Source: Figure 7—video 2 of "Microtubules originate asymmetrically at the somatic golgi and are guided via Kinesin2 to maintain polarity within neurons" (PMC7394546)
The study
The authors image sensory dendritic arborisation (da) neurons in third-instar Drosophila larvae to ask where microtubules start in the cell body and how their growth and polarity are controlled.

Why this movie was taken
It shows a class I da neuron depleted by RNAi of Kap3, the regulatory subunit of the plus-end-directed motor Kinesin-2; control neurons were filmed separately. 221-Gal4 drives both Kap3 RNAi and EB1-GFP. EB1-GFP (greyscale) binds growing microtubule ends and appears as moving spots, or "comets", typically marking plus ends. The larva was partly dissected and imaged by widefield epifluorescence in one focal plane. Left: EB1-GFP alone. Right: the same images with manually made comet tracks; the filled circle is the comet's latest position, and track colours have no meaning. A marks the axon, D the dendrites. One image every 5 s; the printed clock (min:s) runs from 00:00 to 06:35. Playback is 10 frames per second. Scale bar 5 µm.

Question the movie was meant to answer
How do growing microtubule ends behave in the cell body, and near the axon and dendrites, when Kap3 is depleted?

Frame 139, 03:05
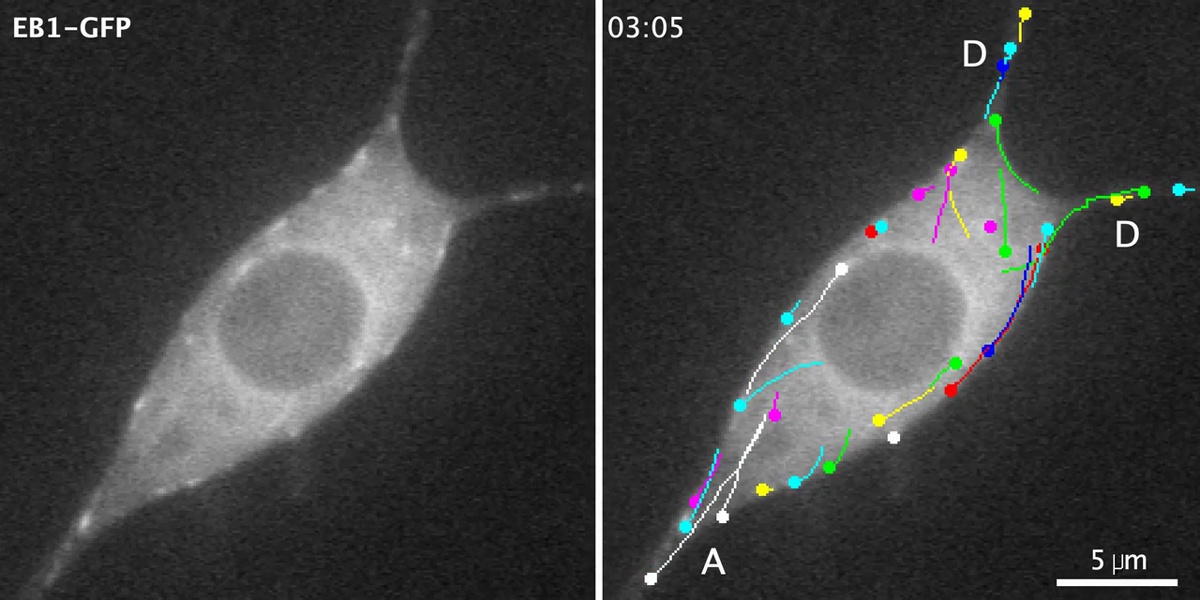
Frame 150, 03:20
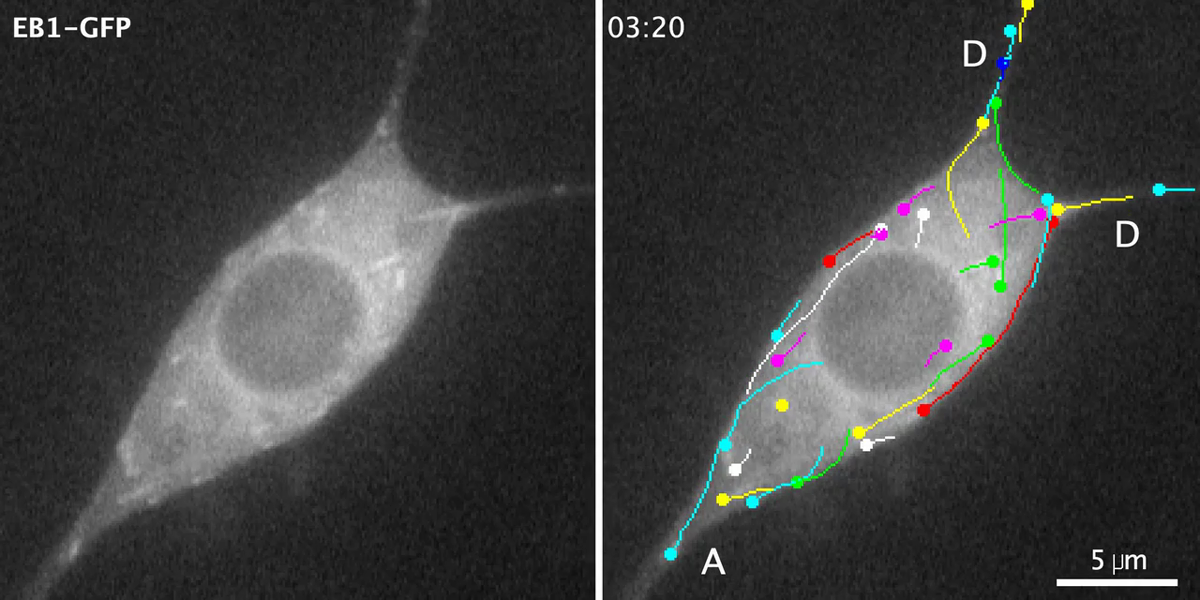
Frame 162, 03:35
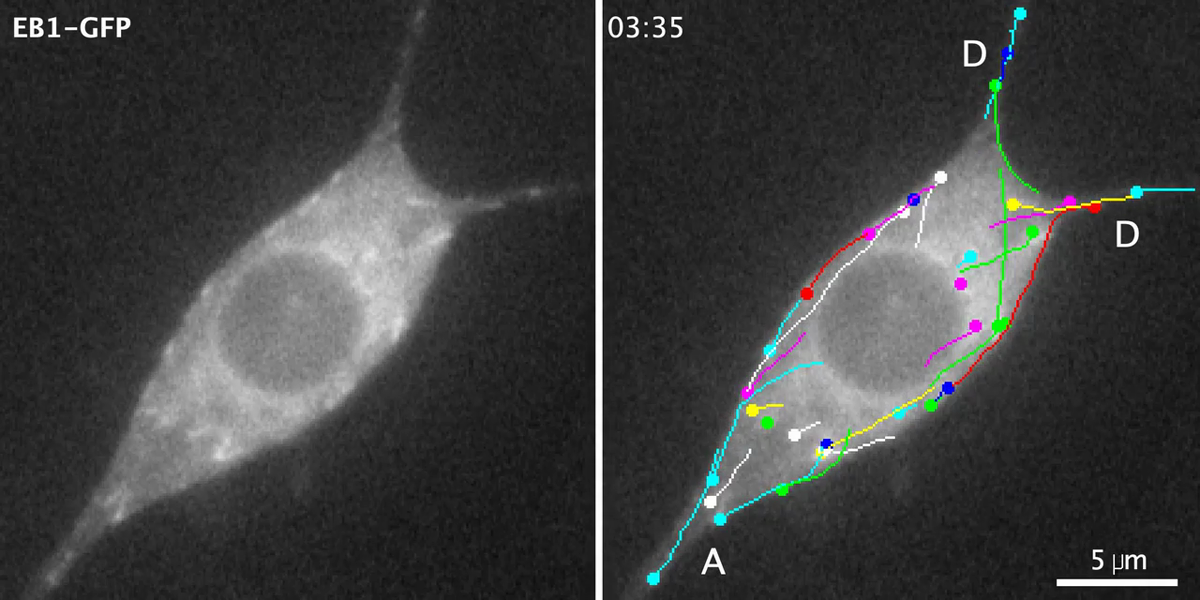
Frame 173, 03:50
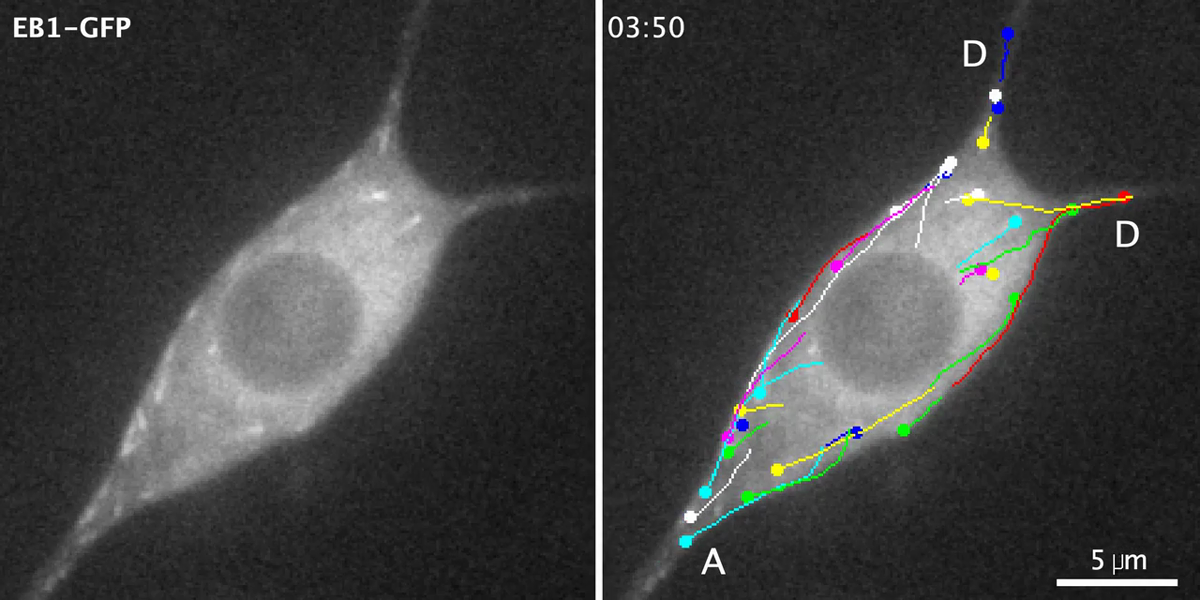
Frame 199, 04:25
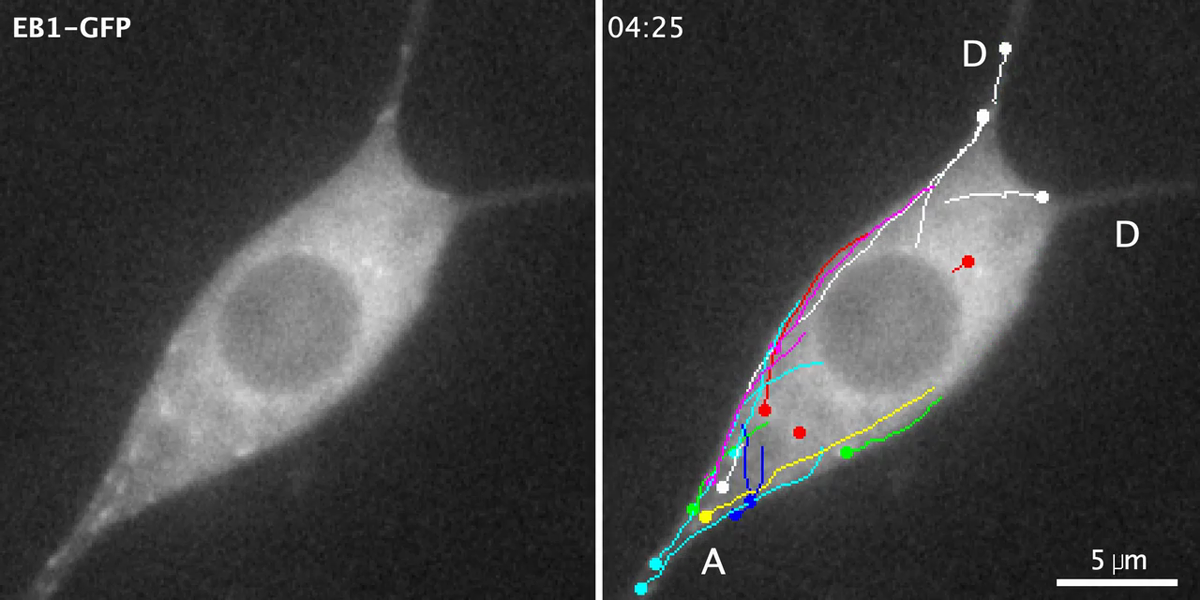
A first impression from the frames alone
Perinuclear site launches a series of ends toward the same dendrite. Frames: between about 03:10 and 04:20 at least four tracks start within roughly 0.7 µm of each other beside the nucleus, and all head toward the dendrite nearer the scale bar; another starts slightly farther off by 04:40. Several reach or approach that dendrite's mouth. The notes describe these ends as crossing the cytoplasm but not that they share an origin. Inference: a somatic nucleation centre, perhaps Golgi, could aim microtubules at one dendrite, so dendritic entry would depend on where ends are born as well as on filtering at the mouth. A stable microtubule bundle with repeated rescue at one point would look similar.

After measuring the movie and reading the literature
Microtubules repeatedly start near nucleus, facing one dendrite
In one fly sensory neuron depleted of a guiding motor, five growing microtubule ends appeared within about 85 seconds at nearly one spot beside the nucleus and all set off toward the same dendrite, three of them entering it; this resembles the Golgi launch sites the authors already describe, but here the Golgi was not labelled.

The untested part first: no Golgi or nucleation marker and no depth information exist for this cell, so what causes the cluster cannot be decided here.

In these neurons, growing microtubule ends in the cell body favour the axon and seldom enter dendrites. This cell was depleted of Kap3, part of the motor that guides those ends. The first reader noticed several ends starting at one place beside the nucleus and heading for one dendrite.

They do. Four starts, at 190, 210, 215 and 260 s, lie within 0.7 µm, and a fifth at 275 s is 0.76 µm from the site centre. All five aim at the dendrite and three enter. A detector working on the untracked channel finds four dendrite-bound starts there, so manual tracking did not create the cluster. Drift is under a pixel. A sixth start, at 340 s, heads away, so this is a burst in one cell, not a lasting beam.

The number of starts is ordinary: random placement gives as many in 18-82% of trials, depending on region. The common direction is not. Five of five aim at the dendrite against nine of 29 nearby starts, and a search of the whole cell for any group as well aligned gives P of 0.006 or 0.017, depending on the null.

One regrowing microtubule cannot explain it, because three ends grow together at 220 s. A tight bundle fits poorly, because paths fan over 2 µm. Four of five starts show little signal upstream, unlike ends known to be already growing. Yet an end from over the nucleus passed through this spot at 110 s on the same heading, so arrival from another depth remains possible. Repeated local initiation is favoured at about even odds.

The source paper already shows labelled Golgi stacks launching successive, similarly directed ends, mostly axonward and sometimes toward dendrites. It reports that 65 of 114 ends approaching dendrites enter after Kap3 RNAi, and draws Golgi-born ends growing straight and ends entering dendrites. I saw small same-direction groups in Figure 6 video 1 and the control, chiefly axonward, but no dendrite-aimed cluster of this size in three other movies.

What the paper does not break down is dendritic entry by birthplace. Here the site supplied three of nine entries into that dendrite; but of ends reaching the mouth, three of three from the site and five of nine from elsewhere went in, too few to differ. Labelled Golgi and three-dimensional imaging in several Kap3-depleted cells would settle it.

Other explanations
Regrowth of several microtubules in a standing dendrite-pointing array, about 22%. For: comets from elsewhere at 95 s and 350 s run in a similar direction. Against: overlapping comets need several microtubules, and the 2 µm fan is not one tight bundle. Not excluded.

Ends rising into focus, about 18%. For: the 95 s comet, first seen over the nucleus at (323,298), passes this spot at 110 s with the same heading; the 210 s comet has upstream signal of 0.091 one frame earlier and is auto-detected at 205 s about 0.6 µm upstream. Against: little upstream signal in the other four. That test only sees in-plane travel; growth from above or below is untested.

Chance plus cell shape, about 10%. For: count P 0.18-0.82; equally dense clumps exist; the aligned group was noticed before testing. Against: whole-cell heading tests P 0.006 and 0.017.

Manual-tracking artefact: effectively excluded by raw-channel detection.

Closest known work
PMC7394546 (source; opened) is nearest. Same: repeated, co-directional comets from single somatic Golgi stacks, and more dendritic entry after Kap3 RNAi. Differs: those stacks were labelled, in cells without Kap3 RNAi, mostly axonward, and origin was not linked to entry. Left as new: one dendrite-aimed burst of 5 in one Kap3 RNAi cell.
PMC11128279 (opened): same neuron family, gamma-tubulin at somatic Golgi lost on grip91 RNAi; no dendrite-aimed somatic origin in the passages read.
PMC7067398, PMC11703082 (abstracts only): nucleation at dendrite branch points.
PMC5940173 (abstract only): Kinesin-2 steering at branch points.
PMC3271965 (abstract only): microtubules organised independently of the centrosome in fly neurons.

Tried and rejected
Single-microtubule rescue: rejected, comets overlap in time. Drift or splicing: rejected. Start count as evidence for a special site: rejected by randomisation. Site-specific entry at the mouth: not supported, 3 of 3 versus 5 of 9. Golgi from EB1-GFP brightness: uninformative, 135.7 inside versus 134.5 around labelled Golgi. A busier spot near (343,393) has mixed headings (resultant 0.15). First automatic tracker run crashed, rerun in a check. Extracted tracks can mislink same-coloured dots: the 95 s comet jumps after 140 s and that part is unused, so entry counts are approximate. Many short white tracks in Fig 6 video 1 are probably bright Golgi pixels and were ignored.

